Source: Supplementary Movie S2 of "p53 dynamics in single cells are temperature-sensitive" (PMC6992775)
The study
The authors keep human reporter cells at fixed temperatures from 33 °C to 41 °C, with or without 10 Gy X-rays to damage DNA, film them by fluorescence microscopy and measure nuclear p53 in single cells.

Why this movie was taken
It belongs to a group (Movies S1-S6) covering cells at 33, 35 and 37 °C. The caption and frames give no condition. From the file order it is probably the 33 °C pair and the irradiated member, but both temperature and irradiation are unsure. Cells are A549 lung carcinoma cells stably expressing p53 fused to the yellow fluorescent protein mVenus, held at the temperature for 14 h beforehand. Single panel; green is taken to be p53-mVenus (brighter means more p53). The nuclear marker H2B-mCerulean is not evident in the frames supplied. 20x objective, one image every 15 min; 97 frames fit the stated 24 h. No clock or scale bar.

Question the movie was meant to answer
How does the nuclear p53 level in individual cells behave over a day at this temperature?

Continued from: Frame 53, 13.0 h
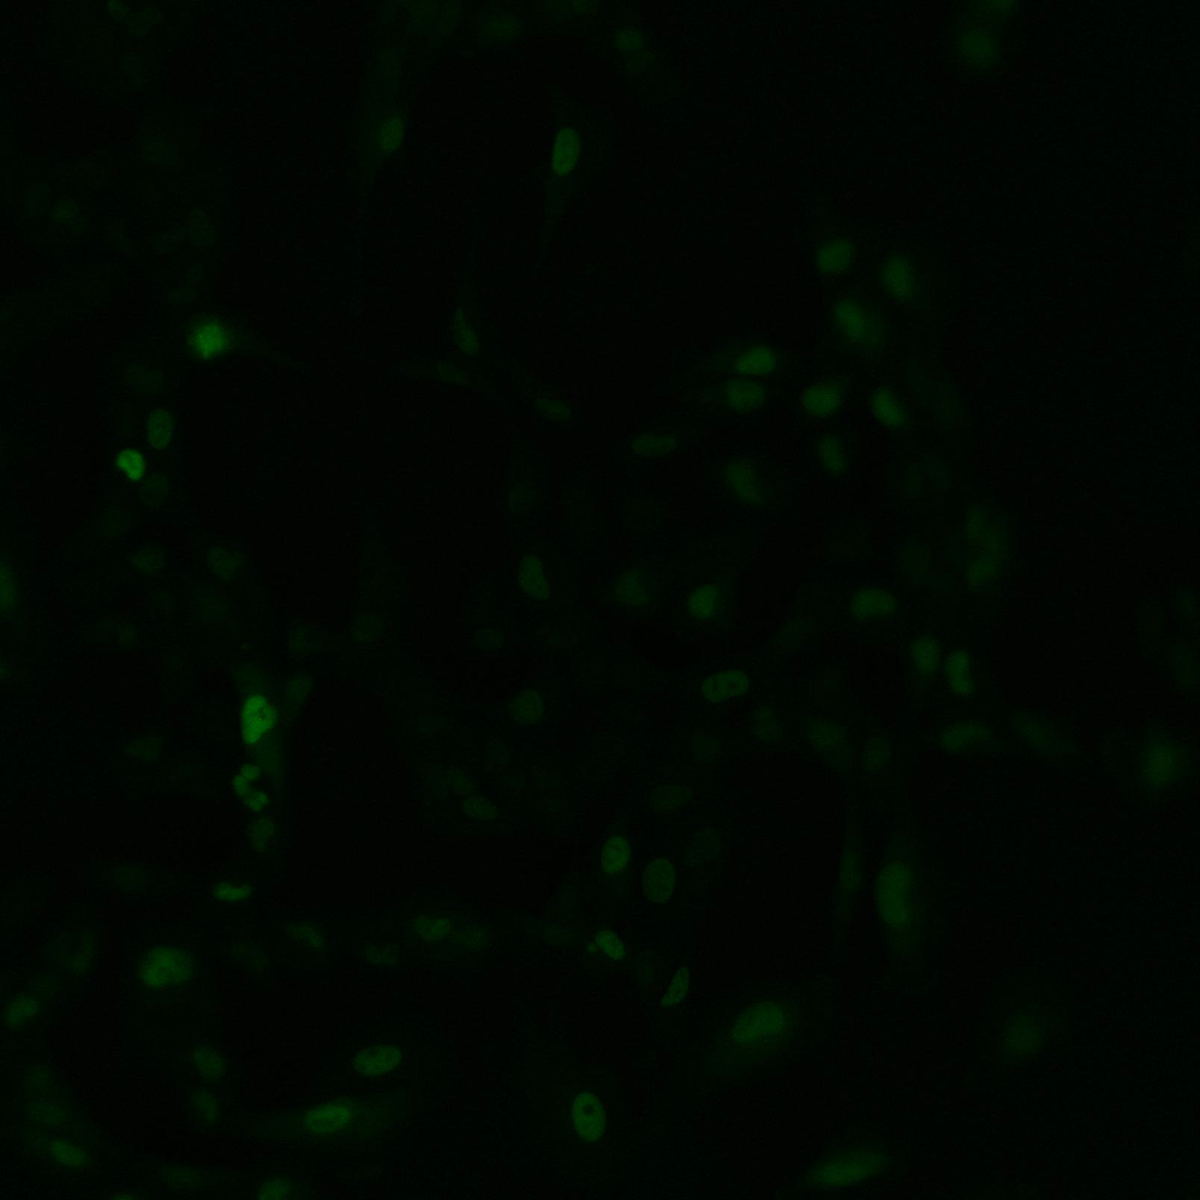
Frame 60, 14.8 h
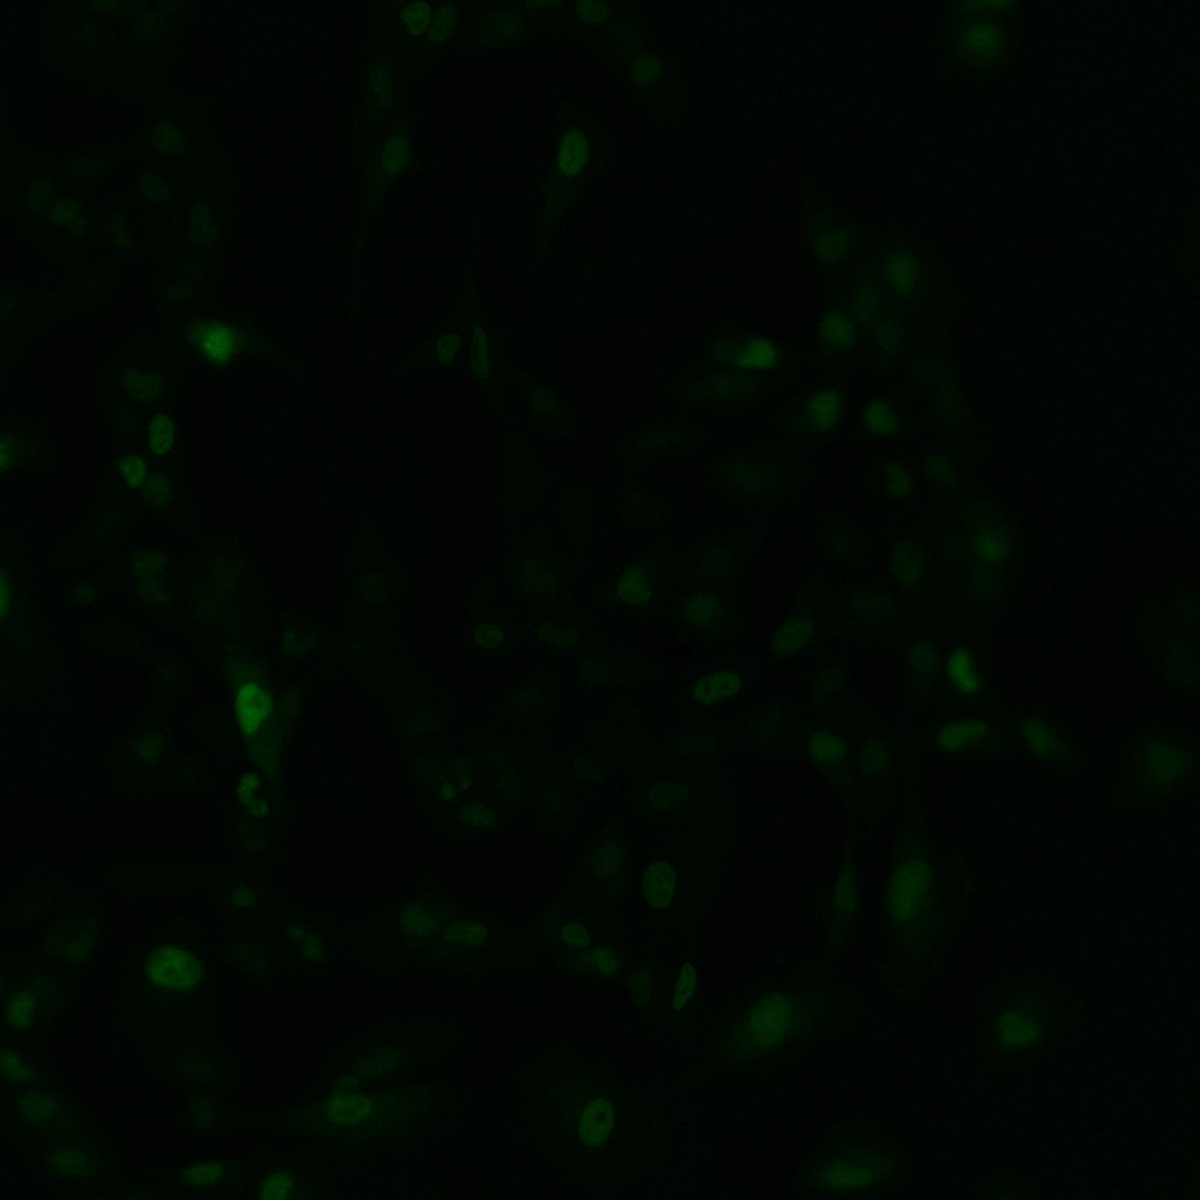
Later p53 accumulations prove short-lived: many cells crest near 14 h, and clear falls follow. The large nucleus above the lower-left cell with labelled cytoplasm, filled with p53 by 12.5 h, stays high through 13.5 h, then empties steadily until only a faint trace remains at 14.8 h. Its neighbour keeps a clear nuclear outline, so a local fall is likelier than bleaching or focus alone. A rise and fall within a few hours fits a pulse ended by renewed MDM2-driven degradation.

A nucleus at the lower edge of the central group, the top of the former chain, loses most of its second accumulation by about 13.5 h while the sharp one beside it holds. The notched nucleus in the right part of the group empties too, and several neighbours fade, partly through softer focus, but one near the group's right edge brightens. The brightest left-hand cell holds its second accumulation until about 14.5 h and is just starting to dim, so pulse length as well as timing differs between cells. The bright lower-left cell at the left end of the lower row keeps gaining instead.

In the lower row, the left of the paired nuclei brightens to about 14 h and then dims while the right one stands out. The two may pulse separately, though focus contributes.

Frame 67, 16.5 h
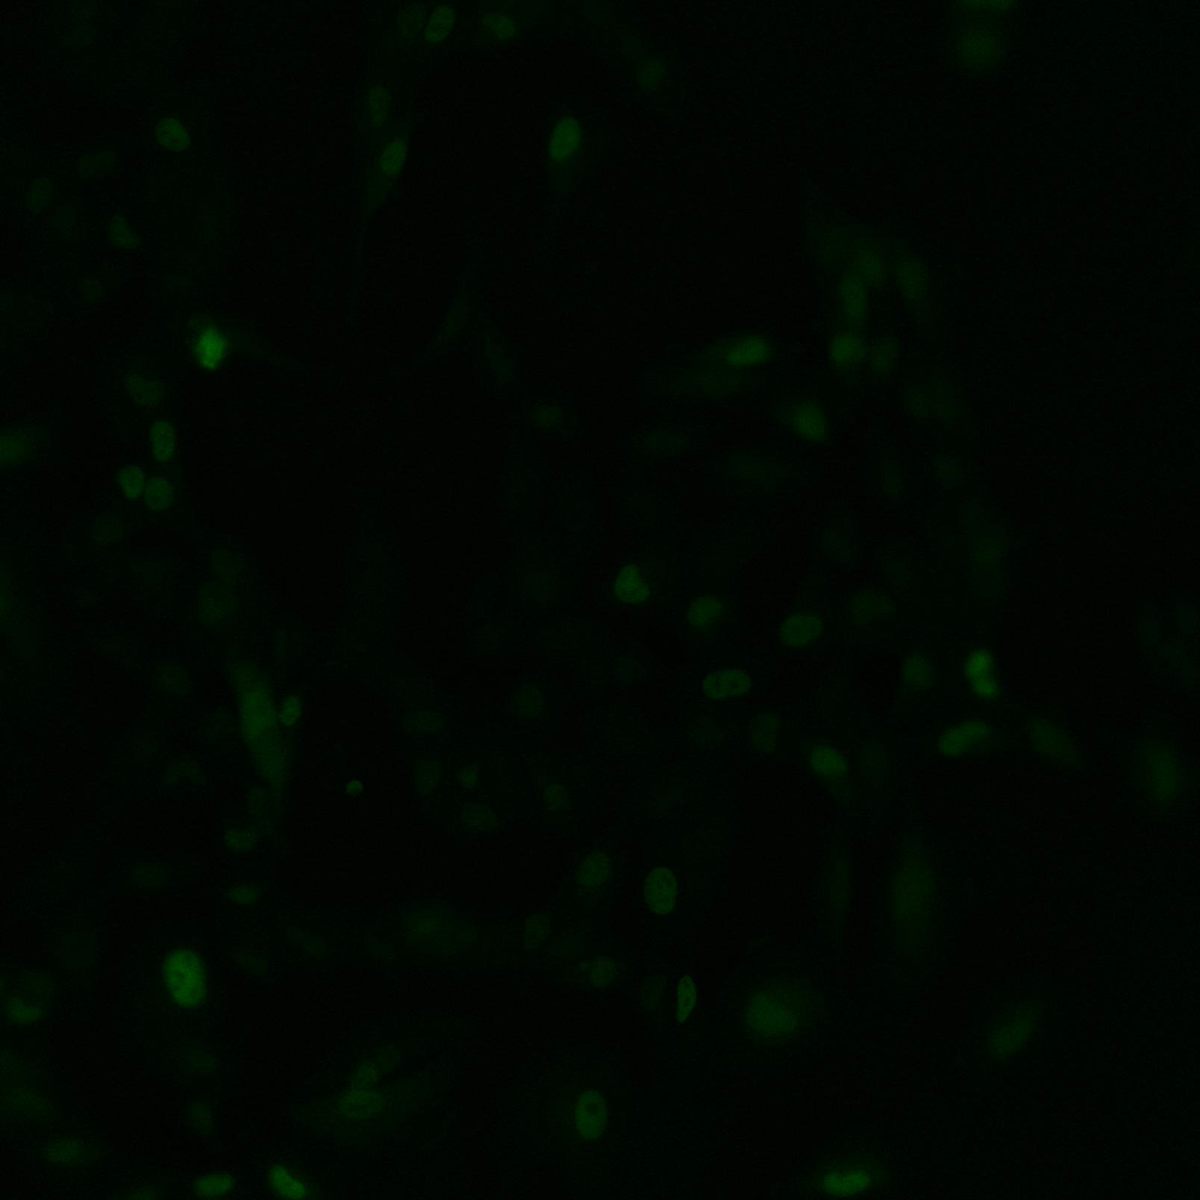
The brightest left-hand cell ends its second p53 accumulation. Its nucleus dims steeply from about 14.5 to 15.5 h, about as quickly as in its first fall, and by 16.5 h barely exceeds its labelled cytoplasm. Renewed MDM2-driven degradation is the simplest cause. Export or defocus could add to the effect, since the lobed nucleus below blurs, though a small nucleus beside it is distinct at 16.5 h; the cell stays elongated, which argues against mitotic envelope breakdown. Its two accumulations peaked near 6 and 14 h and its low points lie about six hours apart, in the range of pulses known at 37 °C, but one cell cannot identify the temperature.

The lower-left cell with labelled cytoplasm also reaches a low point near 16 h, with only about a quarter of the nuclear signal it had at 8 h. In the upper right of the central group, a compact nucleus loses its p53 gradually, nearly all of it by 16.2 h, while its left neighbour stays fairly bright, so bleaching is an unlikely cause. The bright lower-left cell at the left end of the lower row, the isolated lower cell and several central nuclei still hold p53, so clearance remains cell-specific.

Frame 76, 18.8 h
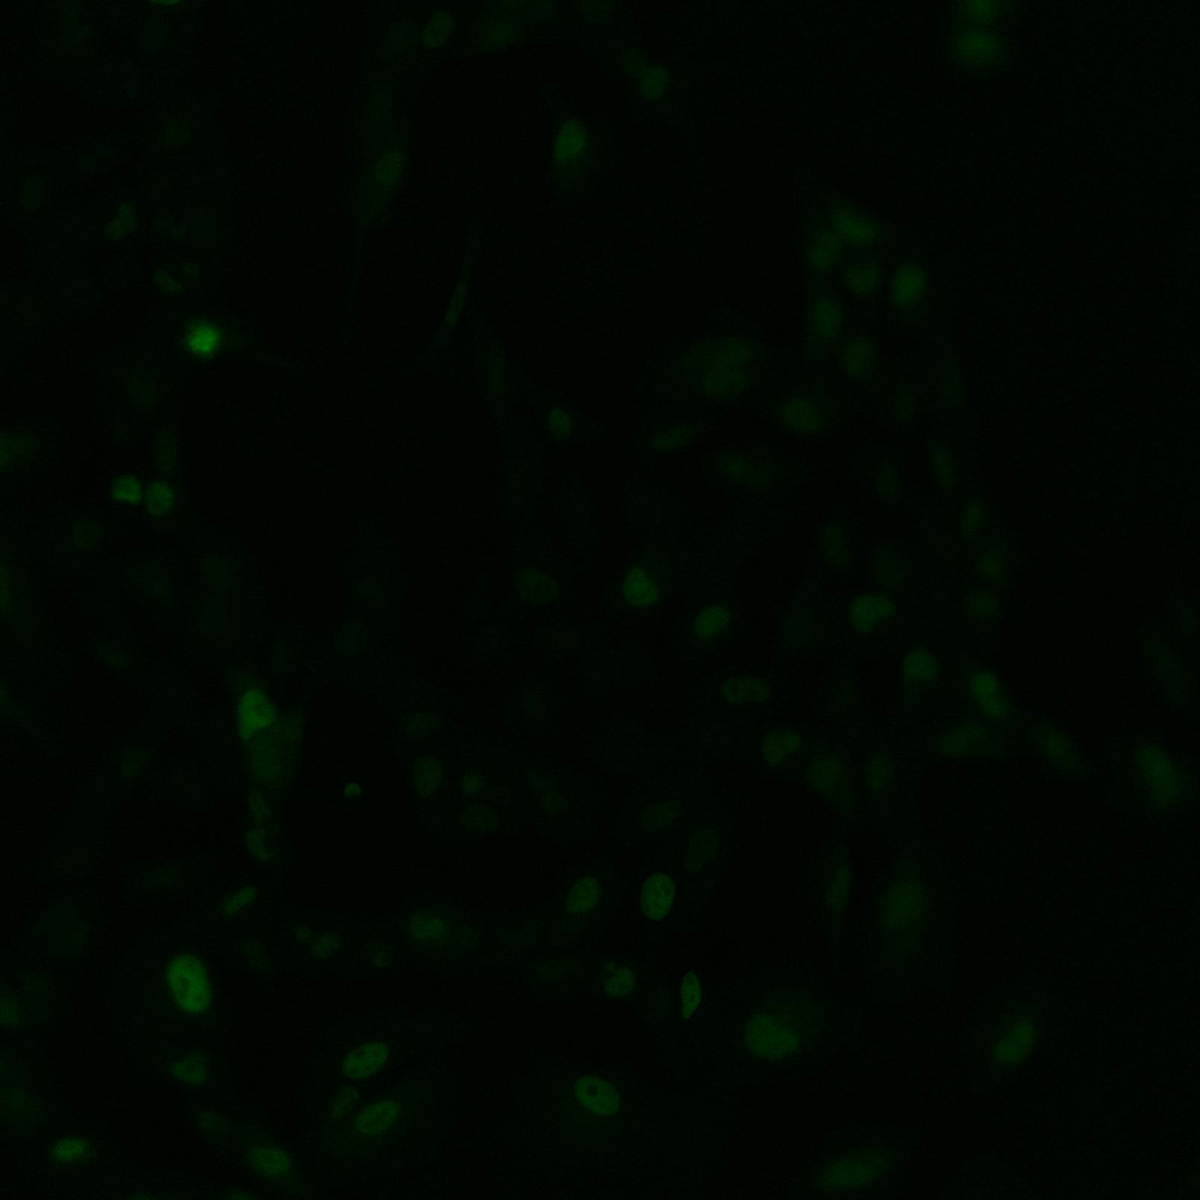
Clearance and renewed accumulation run side by side, with accumulation slightly ahead, so p53 pulsing continues out of step past 18 h. In the right part of the central group, one oval nucleus loses nearly all its p53 between 16.5 and about 17.5 h, while its right-hand neighbour, the notched nucleus that emptied by 14.8 h, gains p53 until it stands out clearly by 18.0 h and stays high. Such opposite changes argue against bleaching or a uniform focus shift; MDM2-driven degradation probably dominates in the first cell and synthesis in the second.

The brightest left-hand cell begins a probable third accumulation: its nucleus stays dim through about 17.5 h, then stands out by 18.5-18.8 h. This supports repeated pulsing, although the small nucleus beside it blurs, so a change of height could contribute.

The lower-left cell with labelled cytoplasm starts a second accumulation, its nuclear signal rising by about half or more, and the nucleus just above it, which emptied by 14.8 h, refills until its dark nucleoli show again. Both nuclear outlines were already visible while faint, so sharper focus adds to these gains but does not explain them. The bright lower-left cell at the left end of the lower row keeps high p53.

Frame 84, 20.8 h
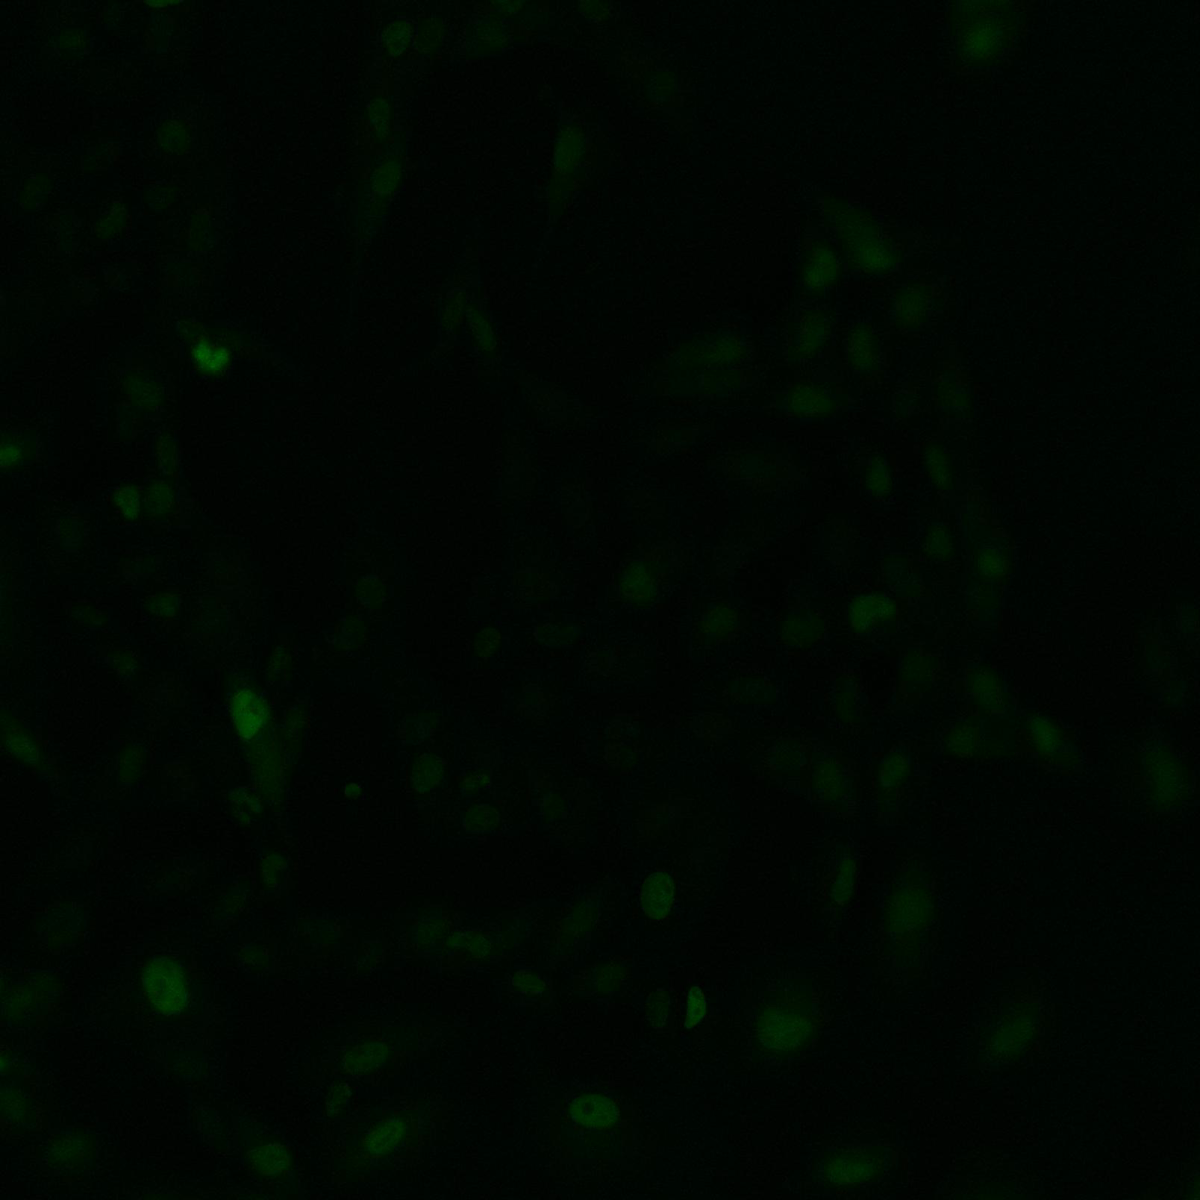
P53 clearance and accumulation nearly balance over these two hours, and the clearest changes are local falls. At the lower edge of the central group, one nucleus loses roughly half of its p53 between 18.8 and about 19.8 h, while the sharp, nucleolus-bearing nucleus to its right dims only slightly. That contrast favours local degradation, probably MDM2-driven, over bleaching, though the losing nucleus also blurs. The two-lobed nucleus of the central group, which held steady p53 for most of the day, fades to a faint trace by about 20 h. Several nuclei in the right part of the group fade too, partly through softer focus, while the notched one there stays high.

The brightest left-hand cell keeps p53 high in its nucleus through 20.8 h, well above its labelled cytoplasm, which strengthens the case for a third accumulation. The lower-left cell with labelled cytoplasm peaks at about 20 h and then dims, and the nucleus just above it, full through 20.0 h, loses about half of its signal. Both second accumulations are ending, although some softening adds to the loss. The bright lower-left cell at the left end of the lower row dims modestly.

Small gains in the lower row and at the upper left coincide with sharper outlines, so they remain uncertain. No shared rise has returned.

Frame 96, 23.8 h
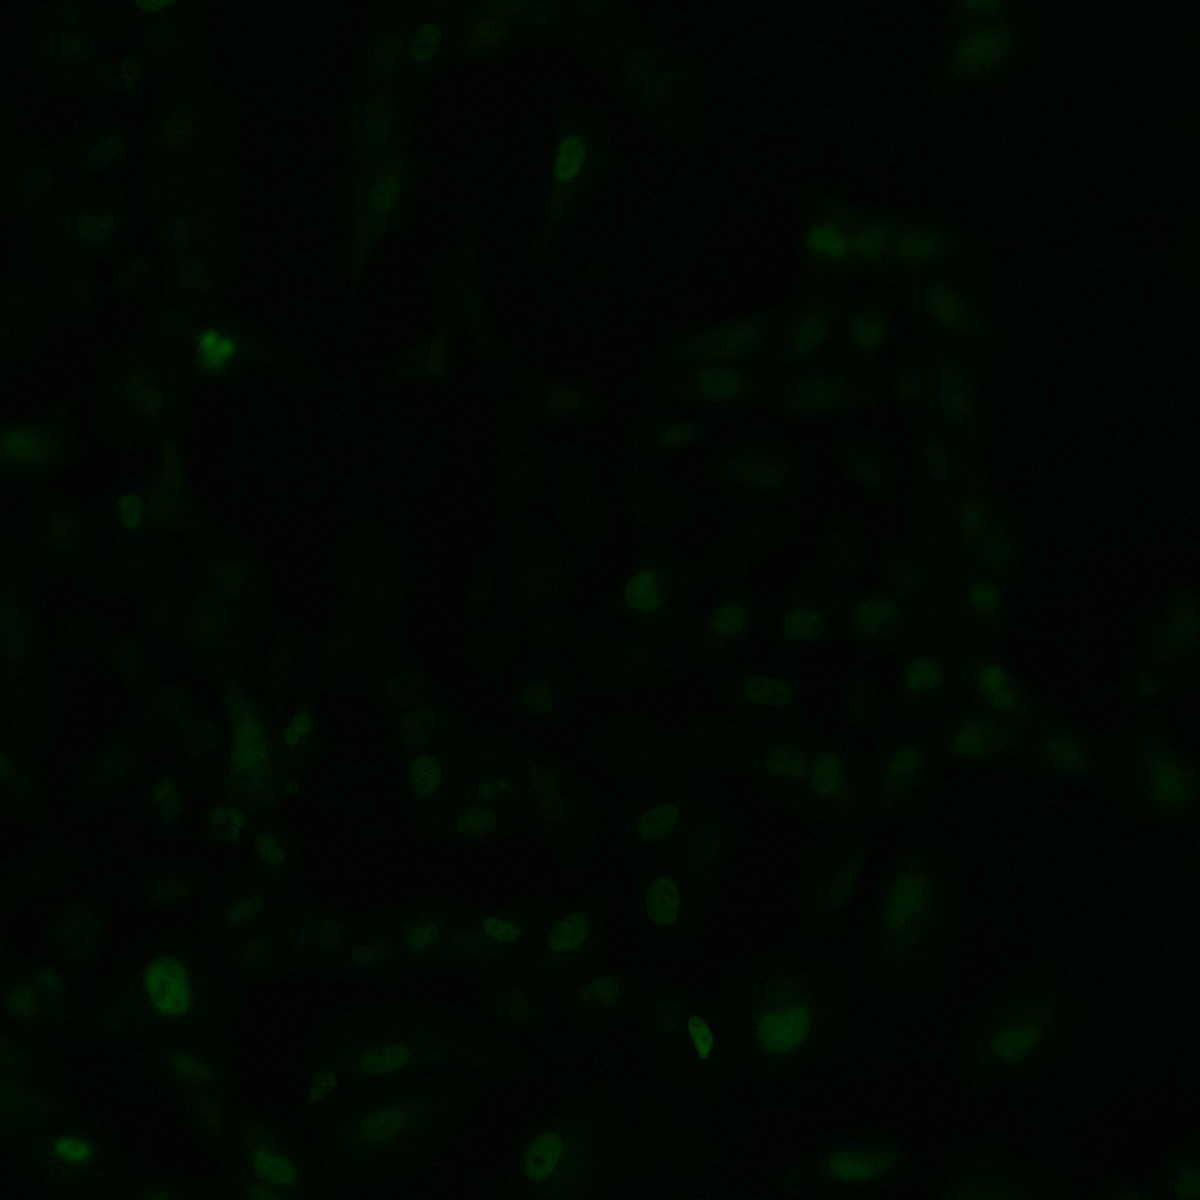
The brightest left-hand cell clears p53 a third time, which confirms its third accumulation. Its nucleus fades mainly between about 21.2 and 21.8 h and by 22.2 h barely exceeds its labelled cytoplasm, where it stays. A small nucleus to its right becomes more distinct meanwhile, so bleaching is unlikely, although softening adds to the loss. Its accumulations peaked near 6, 14 and 20 h, each lower than the last, so the cycle is repeated but not evenly spaced, as expected if MDM2 feedback keeps cycling noisily under persistent damage signalling; the temperature remains unresolved.

Other cells complete repeated cycles too. The notched nucleus in the right part of the central group dims late, ending an accumulation that followed earlier ones near 5 and 12 h, and the lower-left cell with labelled cytoplasm clears its second one by about 22 h. The bright lower-left cell at the left end of the lower row still holds p53. A nucleus near the lower-left corner stands out after about 22.8 h, partly through sharper focus.

The small lobed nucleus at the upper left resolves into several p53-filled rounded bodies by 22.2-22.8 h, suggesting a multilobed or fragmenting nucleus; rotation could contribute, and death is not shown. The day ends with cells out of step.

